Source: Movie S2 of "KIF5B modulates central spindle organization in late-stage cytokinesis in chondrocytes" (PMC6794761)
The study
The authors ask what the motor protein KIF5B, the heavy chain of kinesin-1, does in chondrocytes of the mouse growth plate. They delete Kif5b in chondrocytes (Col2cre; Kif5b fl/−) and compare these with Kif5b fl/+ controls, in tissue and in culture.

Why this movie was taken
It follows a living primary chondrocyte from a Col2cre; Kif5b fl/− mouse; a separate movie shows a Kif5b fl/+ control. Cells were isolated from femur and tibia growth plates of newborn mice, mainly the proliferating zone, and cultured on fibronectin. Single panel, greyscale transmitted light (the methods say bright field; the frames look like phase contrast), with no fluorescent marker. Several cells are in view and the cell of interest is not marked. Frames are 5 min apart; the printed clock runs from 00:00 to 170:00 (min:s), 35 frames. No scale bar is seen in the first and last frames.

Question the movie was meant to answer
How does a chondrocyte lacking KIF5B behave when it divides, what shape changes occur and when, and what is the outcome?

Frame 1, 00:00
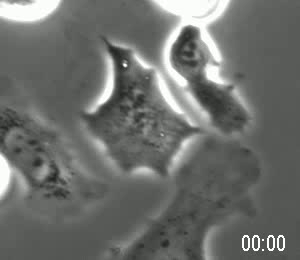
These are growth plate chondrocytes taken out of cartilage and spread on fibronectin. In the intact growth plate, proliferating chondrocytes divide and their flattened daughters rearrange into columns, which drives bone elongation. To divide in culture, an animal cell usually loosens its adhesions, rounds up as its actomyosin cortex stiffens, separates its chromosomes on a spindle, then constricts a cleavage furrow, respreads and cuts the last bridge. Kinesin-1, built on KIF5B, carries cargo such as membrane vesicles and organelles toward microtubule plus ends, so its loss could affect any step that depends on delivery, including furrow completion, abscission or respreading. The movie tests which of these steps, if any, go wrong.

At the start, the central cell, probably the one being followed, is well spread and shows no rounding or furrow. Its edges bow inward between pointed corners, as expected when a contractile cortex pulls between a few firm adhesions. Its granular centre shows no clear nuclear outline, so I cannot tell interphase from early prophase. Two other cells show a nuclear region with dark bodies, probably nucleoli, consistent with interphase: a flat cell across an open gap, and a close neighbour whose nuclear region sits in its thick, narrow end while its other end is spread. A large flat cell lies beyond the central cell's base. The intensely haloed cells at the margins are rounded and thick, but whether they are mitotic, poorly attached or dying is unclear.

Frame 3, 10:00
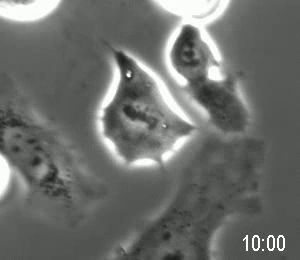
The central cell is now in mitosis, which makes it very likely the cell being followed. Its scattered dark material gathers into coarse clumps by 05:00 and into a single irregular bar by 10:00, with clearer cytoplasm on both sides. Without a DNA label, the best reading is condensed chromosomes congressing toward a metaphase plate, with spindle microtubules probably excluding organelles from the flanking zones. The missing nuclear outline at 00:00 therefore probably meant that the nuclear envelope was already breaking down.

The cell also starts to round up, mostly after 05:00. It withdraws the corner on the side away from its close neighbour, its concave edge there bulges outward, and its brighter halo fits a thickening body. Thin strands left at its tip and base are probably retraction fibres, which keep a rounding cell tethered to fibronectin. Its tip and the corner facing the close neighbour still hold, so rounding is incomplete as the chromosomes align. Losing KIF5B has not prevented chromosome gathering here, but whether the incomplete rounding is abnormal needs later frames and the control.

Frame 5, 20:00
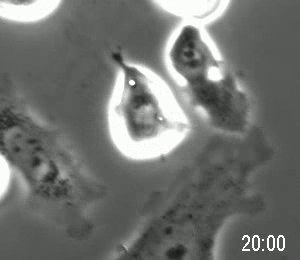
The cell has probably passed from metaphase into anaphase. At 15:00 its chromosomes still form one plate, straighter and more even than at 10:00. By 20:00 the plate is gone, leaving a clear central zone with dark material on the two sides the plate had faced. Sister chromatids pulled toward opposite poles would leave such a gap, filled by spindle microtubules. Polar organelles could account for some of the dark material, and thickening could have blurred the plate, so separation is likely rather than proven. If it is real, the checkpoint was satisfied without KIF5B.

The cell rounds further, pulling in its base and sides, and its widening halo indicates a taller body, probably through cortical contraction and adhesion release. Yet its tip stays anchored by a thin stalk ending in a dark knob left outside the body, and the corner facing its close neighbour also holds. It enters probable anaphase teardrop-shaped, with no furrow yet.

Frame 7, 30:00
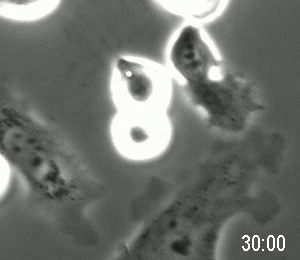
The cell has entered cytokinesis, with a furrow cutting across where the chromosome plate lay. It releases the corner facing its close neighbour and lengthens by 25:00, when a shallow waist appears. By 30:00 it is a figure of eight with dark contents in both lobes. Constriction at right angles to the inferred spindle axis makes the anaphase reading at 20:00 much firmer. In other animal cells, the anaphase spindle midzone activates RhoA at the equator, building an actomyosin ring, and the midzone kinesin involved is kinesin-6. Starting the furrow without KIF5B therefore fits.

The lobes differ in adhesion: the far one is round, while the other stays drawn to a point at the old anchor, although its stalk and knob have been pulled in. The rounder lobe's smaller dark centre probably reflects greater thickness, not necessarily unequal division. The halo hides the waist, so ingression may be incomplete; the lobes are not yet proven separate daughters.

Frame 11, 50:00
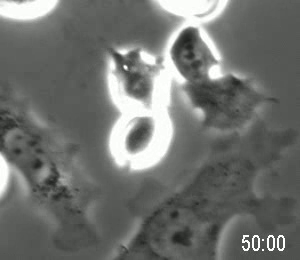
The two halves are leaving mitosis at different speeds: the one that kept the old anchor respreads first, while its partner stays mostly round. From 40:00 the anchored half pushes out new pointed processes beside the old tip. By 50:00 it holds several corners with flatter, granular cytoplasm between them, and its halo has thinned. As Cdk1 activity falls at mitotic exit, cells typically rebuild adhesions and actin protrusions, and a retained anchor probably gives this half a head start. Respreading can therefore begin without KIF5B.

The round half puts out only small, short-lived projections near the waist between 35:00 and 45:00. Its dark centre then enlarges and lengthens by 50:00, suggesting it is starting to flatten, and a small notch breaks the halo at its far end.

The halves have not moved apart. The anchored half now tapers toward the waist, which could mark an intercellular bridge, but the halo still hides whether the furrow has closed, so neither abscission nor furrow failure can be called.

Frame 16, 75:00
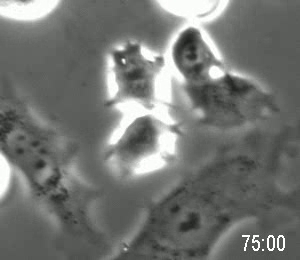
The second half now leaves its rounded state and respreads, about 20 minutes behind its partner. Its far end flattens first, with the halo breaking open there by 60:00. It then sends out a thin process at 65:00 and others by 70:00, and by 75:00 its oval body is angular, held between several corners. The delay therefore looks like slower re-adhesion from a fully rounded state, not failure to spread.

The anchored half puts out processes on both sides of its base from 60:00 to 70:00 and becomes nearly rectangular, so its taper at 50:00 was at least partly incomplete spreading. Each half now anchors itself beside the old furrow, which suggests deep ingression, but a narrow bridge could lie under the remaining halo.

Both halves spread mainly through narrow processes with concave edges between them, and they stay pressed together. Poor delivery of membrane or adhesion components without KIF5B could limit broader spreading, but the mother cell had similar concave edges, so only the control can test that.

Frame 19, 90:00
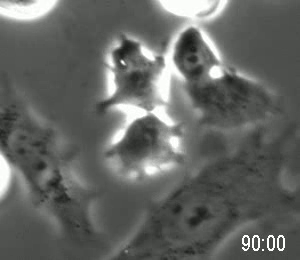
The two halves keep flattening but remain joined, or at least touching, at one narrow point, probably an intercellular bridge. As the halo thins, both bodies can be seen tapering toward this point from 80:00 to 90:00, and it neither widens nor visibly parts, although the halo still covers the point itself. The furrow has therefore ingressed deeply, making early regression unlikely. In HeLa cells, half of the bridges are cut about 74 minutes after they form (PMC10390626), by ESCRT-III, so a link about an hour after furrowing began is not in itself a defect. I cannot resolve a midbody, and simple contact would look similar.

The anchored half lengthens and thickens the process at its base facing away from the close neighbour, and pushes out a new tip at its opposite end. The second half spreads more broadly: cytoplasm fills in between its processes on the side toward the close neighbour and the large flat cell, and the halo at its far end breaks up by 90:00. This weakens the earlier idea that it can spread only through narrow processes. Faint ring-like structures at 85:00 and 90:00 might be re-forming nuclei, but they are too indistinct to count.

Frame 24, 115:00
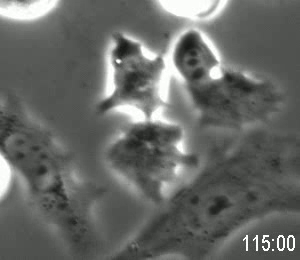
The second half is now the more active one, spreading away from the old furrow while still tied to, or touching, its partner. It sends out a process from its far end at 95:00, which broadens into a stable pointed corner by 110:00 as cytoplasm fills in beside it. Its far-end halo fades and its body becomes broad, flat and granular, so KIF5B loss does not prevent substantial respreading here, probably driven by actin and new adhesions.

The junction stays narrow. It looks like a point until 110:00, but by 115:00 the second half has squared off its edge there and a short, thin neck reaches it from the anchored half. A stretched intercellular bridge would look like this. However, the neck is palest where it meets the second half, so a trailing process or a small gap hidden by the halo is not excluded. The link has neither widened nor clearly parted about 85 minutes after the clear furrow, so abscission remains unproven.

The anchored half makes only small changes at its tip and keeps its concave edges and basal process. Neither half shows a clear nuclear outline, so the possible rings of the last note remain unconfirmed.

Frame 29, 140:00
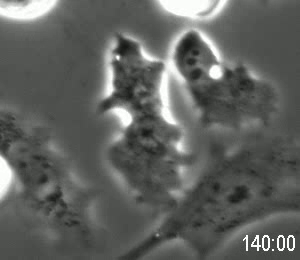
The two halves now appear to be merging again: the link between them, a thin neck at 115:00, thickens slightly by 120:00 to 125:00, opens into a broad band by 130:00, and is about half as wide again by 140:00. A pale line still crosses the neck beside the second half at 125:00, but from 130:00 to 140:00 granular cytoplasm runs through with no complete boundary. The likeliest reading is late furrow regression, about 100 minutes after the furrow was clear. Neighbouring daughters spreading over or against each other could look similar, and the pale line at 125:00 fits that too; without a membrane label continuity is not proven.

If so, KIF5B loss spared furrow formation and deep ingression but not the stabilisation or cutting of the bridge. In other cells, that step needs the ring anchored to the membrane, vesicle delivery and then ESCRT-III. In HeLa cells KIF5B helps carry ESCRT machinery to the bridge, and its depletion delays abscission and leaves more multinucleate cells (PMC10390626), so poor kinesin-1 transport is a plausible cause here. My earlier doubt about regression holds only for the early phase.

Both bodies stay flat and anchored, so this is not renewed rounding. Faint ring-like structures on either side of the junction might be two nuclei, as expected either for one binucleate cell or for two daughters.

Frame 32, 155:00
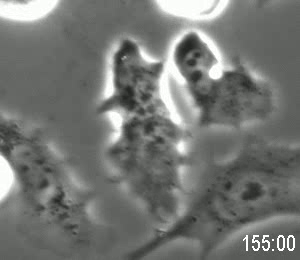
The junction between the two halves keeps widening, to roughly one and a half times its breadth at 140:00, mostly between 145:00 and 150:00, as cytoplasm fills the notch beside the basal process. Dark granules now lie across the former neck, which suits late furrow regression. Once a bridge opens, cortical tension and spreading at its edges could be enough to widen it. However, a paler zone edged by a darker rim on the second half's side, faint at 150:00, crosses most of the waist by 155:00. A slight focus change may have made it easier to see, but it is what a residual cleft or the edge of one daughter against the other would look like, so merging is not settled.

The second half extends its far end until it reaches the process of the large flat cell, while the anchored half's sharp tip blunts and draws in slightly. One elongated cell could do this, but so could two adjoining cells.

Pale areas with dark bodies sit on both sides of the junction and come closer to resembling two nuclei with nucleoli, but their outlines are incomplete and clustered organelles could look the same. Even two clear nuclei would fit either a binucleate cell or two daughters, so they cannot decide the outcome.

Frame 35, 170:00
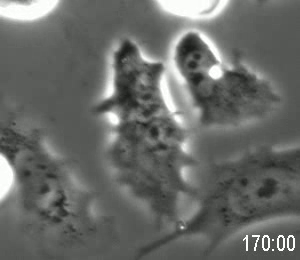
By the last frame the two halves share one broad base, and the neck of 115:00 has not re-formed. Cytoplasm fills the notch beside the basal process further, mostly by 165:00. Late furrow regression stays the likeliest outcome, about 140 minutes after the furrow was clear. However, the pale zone across the old waist persists in every frame from 155:00, and the second half keeps a darker rim along much of it from 160:00, sharpening into a thin line by 170:00. A lasting boundary of this kind fits a residual cleft or overlapping daughters, so complete merging is not shown.

Pale areas with dark bodies still flank the junction, and the second half's now shows two compact spots like nucleoli. Two nuclei are likely, without proof, whether in one cell or in two. The second half also keeps a pointed process on the side toward the large flat cell and adds another nearer its far end by about 165:00, so its adhesion and protrusion continue.

Overall, this KIF5B-deficient cell aligns its chromosomes, furrows and respreads, but shows no clear separation. Besides delivery, KIF5B might support the spindle midzone that stabilises the furrow, but testing that needs the control and markers.

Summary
An adherent chondrocyte dividing in culture has to release its adhesions, round up, separate its chromosomes, furrow, respread and cut the final bridge. This KIF5B-deficient cell starts spread (00:00), and its chromosomes probably gather into a plate by 10:00. It rounds up steadily from about 05:00 and probably enters anaphase by 20:00, still tethered at one tip. A furrow across the old plate position gives a figure of eight by 30:00, so the cell can build and position a contractile ring without KIF5B. The half that kept the tip anchor respreads from 40:00, and its partner follows about 20 minutes later. From 80:00 the bodies taper to a narrow point, and a short neck at 115:00 may be an intercellular bridge. The link then opens into a granular band by 130:00 and keeps widening to 170:00, while both halves stay flat and anchored. Late furrow regression is the likeliest reading, but a pale zone with a darker rim crosses the old waist from 155:00 to the end, so a boundary between two daughters remains possible.

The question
The movie answers partly. The cell rounds up (05:00–25:00), furrows (25:00–30:00) and respreads (40:00–115:00), so these steps can proceed without KIF5B. The probable failure comes late: the narrow link widens from 120:00, and by 170:00 the halves share a broad base. In the separate Kif5b fl/+ movie the cell is a full sphere by 10:00, shows a clear furrow by 35:00, keeps a thin bridge to about 95:00 and appears parted at 100:00, with a distinct nucleus in each daughter. The control thus separates about 65 minutes after furrowing, whereas this cell is still unseparated 140 minutes after. The likely outcome is failed cytokinesis, which would leave one binucleate cell. The nucleolus-like regions on both sides at 155:00–170:00 do not decide this, because two daughters would also have one nucleus each; neither membrane continuity nor nuclei are labelled. One cell of each genotype cannot show that KIF5B loss caused the difference, but in HeLa cells KIF5B depletion lengthens abscission from about 74 to 141 minutes and increases multinucleate cells (PMC10390626).

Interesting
The furrow probably regresses only after the second half has flattened, around 120:00–130:00. Spreading tension might open a weakly stabilised bridge, or spreading might simply bring the daughters into overlap. The same study's GFP-tubulin movies favour a weak bridge: in the sh-Kif5b ATDC5 cell the midzone bundle becomes lopsided and dwindles, and two rounded halves end as what looks like one outline, while the control keeps a paired bundle to the end. These are single cells of another line. Membrane, septin and midbody markers, with photobleaching across the junction and altered adhesion, would test this.

The half that kept an anchor through mitosis respreads first (40:00–50:00). The order is clear; that inherited adhesion causes it is a guess, and the control's daughters also respread about 20 minutes apart after full rounding, so an anchor is not needed for such a delay. Paxillin or active-integrin imaging, on micropatterns that set which side stays attached, would test it.

The close neighbour keeps its nucleolus-containing region, probably its nucleus, in one thick, narrow end while its opposite end spreads (00:00–170:00). Kinesin-1 helps position nuclei in other cells (PMC9537699), so this could reflect KIF5B loss or just ordinary polarity or confinement. The position is clear, the cause unknown. Nuclear and centrosome tracking in both genotypes, with KIF5B rescue, would test it.

